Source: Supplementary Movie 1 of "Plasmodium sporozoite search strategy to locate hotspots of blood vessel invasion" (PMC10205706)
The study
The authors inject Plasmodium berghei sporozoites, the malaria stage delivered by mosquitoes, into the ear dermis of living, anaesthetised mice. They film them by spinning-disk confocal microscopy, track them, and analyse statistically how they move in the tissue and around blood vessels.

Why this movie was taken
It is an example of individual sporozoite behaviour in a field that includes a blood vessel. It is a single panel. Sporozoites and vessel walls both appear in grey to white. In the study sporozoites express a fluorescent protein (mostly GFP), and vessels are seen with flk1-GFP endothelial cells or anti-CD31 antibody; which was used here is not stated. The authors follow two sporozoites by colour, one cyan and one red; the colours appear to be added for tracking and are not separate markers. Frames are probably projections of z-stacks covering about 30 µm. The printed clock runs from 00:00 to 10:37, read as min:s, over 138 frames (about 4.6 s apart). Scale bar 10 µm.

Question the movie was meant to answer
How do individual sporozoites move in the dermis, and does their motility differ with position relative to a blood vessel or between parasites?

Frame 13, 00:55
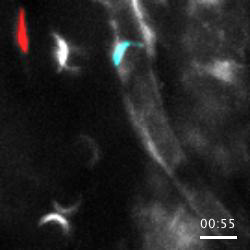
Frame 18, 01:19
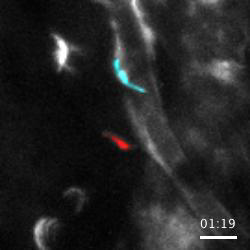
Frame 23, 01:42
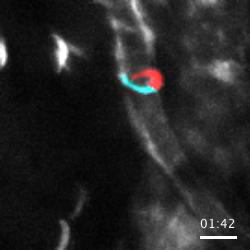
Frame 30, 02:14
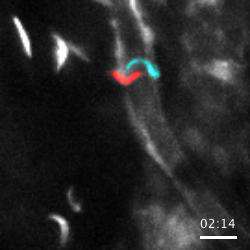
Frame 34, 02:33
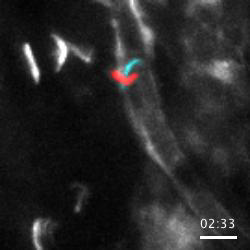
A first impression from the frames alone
Constriction occurs at the near wall while thick, folded bodies gather at the far wall. Frames: thin waists or thin crossings lie at or just inside the near wall in the first cell (00:51, 01:19-01:42, 08:40-09:22) and in the second (03:19-04:29), at sites a few micrometres apart. At the far wall both cells become thick, hooked or C-shaped (second 01:42 and 04:48-07:12, first 09:45-10:18). Inference: the near side may have a sheath with tight openings (basement membrane, pericyte or an endothelial junction) leading into a looser perivascular compartment where cells stay slow. Slowing would then partly reflect a change of compartment. Tilt in depth could mimic both thin and thick shapes, and the second cell's fast crossing at 01:23 shows no clear waist.

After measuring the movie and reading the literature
Malaria parasites narrow beside one vessel wall
In one movie, two malaria parasites lingering at a skin blood vessel repeatedly looked pinched just inside one wall (5 of 11 crossings) and never for long at the other (0 of 7), but coarse depth slicing could mimic a pinch and no marker shows what, if anything, squeezes them.

The decisive tests, raw z-stacks and a sheath label, cannot be run on this movie, and the one other movie gives no clean repeat. What follows concerns two parasites at one vessel.

Cyan (invader) and red (non-invader) linger at a dermal vessel. The first reader proposed that they are pinched at the near wall and bunch up at the far wall because a sheath has tight openings into a looser space.

The shape contrast is real in the picture. Apparent width is least just inside the near wall (cyan 1.55, red 1.69 um) and greatest at the far wall (2.36, 2.84 um), over a handful of visits with one exception on each side in cyan. On the near wall itself bodies are of middling width, so the thin part is inside it.

A mirrored census shows where necks persist: 5 of 11 crossings just inside the near wall, 0 of 7 just inside the far wall and 0 of 27 in the other three zones. Near against far is p = 0.10 by event. Six of eleven near-wall crossings therefore show no lasting neck. In three events nearly the whole body passes a stationary neck. All five necked events lie in or within about 3 um of a lasting dim stretch of near-wall label; two crossings there lack a neck, and the far wall's own dip shows none.

The cause is untested. Tracking used projections of six planes over 30 um, and sporozoites circle vessels. A body curled round a tube would look thick at its sides and thin across its face, and a path passing between planes would give a fixed dim neck with no pore. Width rises with brightness, half the far-wall points are near saturation, and cyan is half as bright at the near wall. Brightness matching shrinks but mostly keeps the thinning. Nineteen of 151 grey objects in open matrix also score as necked. In Movie 2 pooled width shows no side difference; its neck count was lopsided but several flagged frames are overlapping parasites or wall signal.

A change of compartment is not supported as the cause of slowing: both cells are already slow at the near wall before passing. Red's quick exit on the far side is one event.

Figures 1-4 plot no body shape. Hopp 2015 already suggested gaps in the capillary sheath as entry sites. What remains new is the set of fixed necks; a mixture of depth geometry and some real narrowing seems most likely.

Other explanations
A. Projection, focus and display only, no real narrowing (about 25%). For: planes roughly 5-6 um apart; dim near-wall signal that rises as cyan passes (about 17-20 to 50 units); near-saturated far-wall points; added colour masks; 19 of 151 grey objects in open matrix score as necked. A vessel tilted in depth could make the two sides differ. Against: defocus should broaden a dim body, yet thinning remains in most matched-brightness bins.
B. The reader's model: tight openings in a near-side sheath leading to a looser compartment, with slowing due to that change (about 20% for an opening of some kind; the slowing part less). For: necks lie just inside the near wall in 5 of 11 events and 0 of 7 at the far wall; all 5 lie in or within about 3 um of the dim stretch; speed in the vessel footprint is 0.07-0.15 um/s vs 0.6-0.8 outside; red leaves the far side in about 3 frames. Against: both cells are already slow on the near wall before passing (0.16, 0.04 um/s); 2 of 7 events in the dim range have no sustained neck; the far-wall dip has none; no sheath label.
C. Passage through an endothelial cell or moving junction (about 5%). For: ring-like fixed neck. Against: repeated passage back and forth; no membrane marker; entry into the lumen not resolved.

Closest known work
Nearest: PMC10205706 (source, opened by passages and Figs 1-4): same movie; slow probing and entry hotspots; no body shape.
PMC4594146 (Hopp 2015, opened by passages): sporozoites slow and circle dermal vessels; it already proposes that gaps in capillary basement membrane, with pericyte contacts, may be preferred entry sites. What is left as new is only the observed fixed necks just inside one wall (5 of 11 events, 2 cells), before the invader's entry.
PMC8033530 (opened by passages): several Plasmodium species circle vessels; no constriction match.
PMC8033522 (opened by passages): sporozoites slow in smaller-pored gels; says they squeeze through pores in skin.
PMC6893294 (opened by passages): body constriction at the moving junction in Toxoplasma and merozoites.
PMC2963283 (opened): sporozoites cross liver endothelial cells wrapped in host membrane.
PMC12606807 (opened, no keyword match).

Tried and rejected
First neck detector on the largest fragment: misses bodies split at the neck, replaced by the census. Frames as independent samples: rejected. Fixed neck as proof of squeezing: rejected, coarse planes predict it too. Movie 2 neck count: rejected after viewing. Preference for the dim stretch: 5 of 7 vs 0 of 4, p = 0.06 with a range set afterwards, so only suggestive.

